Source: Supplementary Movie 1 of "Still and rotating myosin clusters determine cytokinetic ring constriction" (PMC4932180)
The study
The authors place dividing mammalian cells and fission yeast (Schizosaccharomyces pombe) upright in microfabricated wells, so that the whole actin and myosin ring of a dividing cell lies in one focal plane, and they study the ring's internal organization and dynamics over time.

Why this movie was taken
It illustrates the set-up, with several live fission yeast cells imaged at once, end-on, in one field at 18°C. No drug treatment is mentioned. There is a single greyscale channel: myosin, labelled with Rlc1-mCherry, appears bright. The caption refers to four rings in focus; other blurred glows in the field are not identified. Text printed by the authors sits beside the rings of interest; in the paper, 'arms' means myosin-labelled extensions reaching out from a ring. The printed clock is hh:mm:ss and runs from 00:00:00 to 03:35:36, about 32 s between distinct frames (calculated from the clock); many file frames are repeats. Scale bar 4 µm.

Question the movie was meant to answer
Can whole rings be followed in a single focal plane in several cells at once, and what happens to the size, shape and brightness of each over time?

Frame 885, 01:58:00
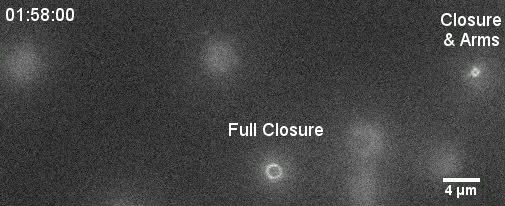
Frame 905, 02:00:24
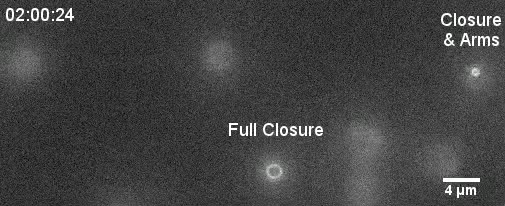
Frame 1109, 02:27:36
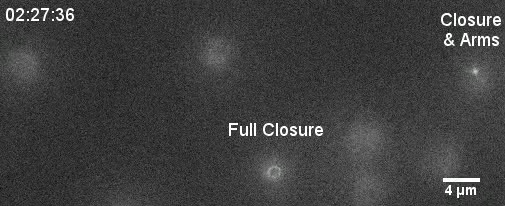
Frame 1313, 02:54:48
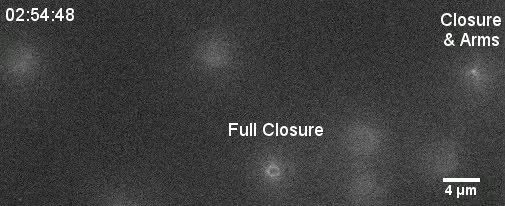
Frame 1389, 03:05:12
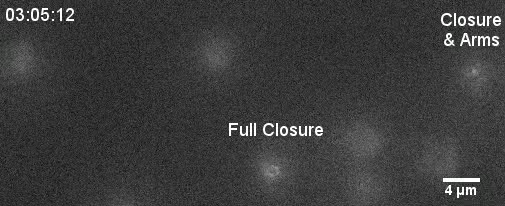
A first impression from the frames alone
An armless ring slows, loses myosin and stalls open at about 1.3 µm. Seen: this ring narrows from about 3.6 µm, slows after about 01:44 and is still open at about 1.3 µm at 03:35:36, despite its label. By the notes' measurements, myosin per unit length first rises by about 40%, then falls below its starting value as the pace drops. The third cell's ring was still closing at 0.016 µm per minute at this size, so small size alone does not explain the stall. Inference: the ring may drop below a working motor density, the septum may have halted and myosin loss may follow, or accumulated light may have injured the cell. The stall without shedding suggests that slow dispersed loss and bundle shedding are separate exits for ring myosin.

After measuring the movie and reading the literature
A "Full Closure" yeast ring never fully closes
In a long cold recording, one of three measurable fission yeast division rings, labelled "Full Closure", slows from about two hours and is still open at the end; the only other ring still measurable then slows too, so an effect of long imaging or ageing of the preparation is the likeliest but untested cause.

The paper uses upright fission yeast to follow whole division rings. One of three measurable rings in this 18°C movie, labelled 'Full Closure', does not close within the recording. What caused this cannot be tested here: there is no light-dose, viability or wall control.

What is seen: its myosin ridge narrows from 3.31 to about 1.0 µm, equal to the first reader's 3.6 and 1.3 µm once blur is included. Its pace is 0.017-0.018 µm/min at 30-75 min, about 0.014 until 120 min, then half that, and indistinguishable from zero after 190 min. The break is at 123 min, interval 120-126, later than reported. A hole is visible to the end.

The myosin account needs correction, because the movie joins acquisitions of different gain. Against two other glows, myosin per length rises 25-31%, is still 15-27% above its start at 120-132 min when the pace has halved, and ends at 58-71%. The loss is real. Which came first is unresolved: some references place part of the fall before the slowing, others after. Arms are nearly absent, with a weak signal at 209 min.

Small size alone is not the reason: the third ring passed 1.0-1.3 µm at 0.0155 µm/min, and one 27°C ring at about 0.08. But the third ring, the only other one still measurable, slows by a third at the same acquisition restart and a different diameter. Below 1.7 µm, the later-measured ring is always the slower, for example 0.0345, 0.0131, 0.0016 at 0.7-1.1 µm. At 1.7-2.2 µm the later ring is the faster, so any decline starts late, and the third ring was near its end anyway. I favour decline from accumulated light or chamber ageing at about 50%, as inference from three cells in one field. A septum that stopped in this cell remains possible.

That stalling without shedding reveals separate exits for myosin is not supported: the 27°C ring also dims and slows near its end, and one failing cell says little about normal disassembly.

The text and the figures viewed (Figs 1 and 3, Supplementary Fig. 2) do not report the stall; Figs 2, 4, 5 and 6 were not viewed. The nearest known paper, PMC3419747, shows salt stress collapsing or discoordinating yeast rings; shedding is described as normal in PMC11433389. What is left as new is one uncontrolled example. The decisive test is the same 18°C recording with far fewer exposures and a wall marker. The main practical value is that the label misdescribes the last frames.

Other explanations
1. Septum growth stalls in this cell and myosin loss follows (about 20%). For: rate halves while corrected myosin is 1.15-1.27 of start. Against: no wall marker; does not explain the third ring. Could also be the route of field-wide injury.
2. Myosin loss comes first and slows the ring (about 12%). For: three references (A1, U2, own cytoplasm) show some fall before 120 min, and with A1 the break is 103 min (89-120). Against: density is still above its start when the rate has halved; with A2 the break is 126 (115-137), with U1 110 (93-128), with U2 120 (91-155), so the order is unresolved.
3. Ordinary terminal slowdown at larger size in the cold (about 12%). For: Movie 3 and Fig. 1h slow near the end, and Movie 3 dims. Against: those occur at about 0.5-0.9 µm, and the third ring at 18°C passes 1.0-1.3 µm at 0.0155.
4. Defocus, tilt, fit floor or clock artefact (about 6%). Against: stable blur width, visible hole, rings fitted to 0.4-0.5 µm, no duplicated noise among kept late frames. Original stacks are unavailable.

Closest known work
Nearest: PMC3419747 (opened, passages): salt stress collapses or discoordinates wild-type rings and septum machinery. Same: rings are stress-sensitive. Differs: collapse after a shock, not gradual slowing of an intact ring during imaging. Left as new: one uncontrolled example of an intact untreated ring running down open at about 1 µm.
PMC4489101 (opened, passages): cdc15 SH3 mutant cells with open septa lose ring proteins as septum formation slows. Differs: mutant.
PMC11433389 (opened, passages): 'shedding' along the septum is a normal route of ring disassembly from 50% constriction; the passages read do not describe a stalled ring without shedding.
PMC4932180 (opened): source; normal closure and drug stalls.
PMC7661037, PMC10005788 (abstract openings only): stress delays constriction onset; myosin light chain phosphorylation in respiration. Searches for light damage to yeast rings gave no direct match.

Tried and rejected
Raw brightness as myosin: gain changes between segments. The two 'Arms' cells as references for absolute change: their own glow falls as their rings break down, giving an apparent 2.3-fold rise. The ring cell's own cytoplasm: depends on the opening. Defocus and fit floor: not supported. A clear order between myosin loss and slowing: not resolved. Pace falling with elapsed time at every size: contradicted at 1.7-2.2 µm. Third-ring fits after about 130 min were unstable with free blur and were redone with fixed blur.

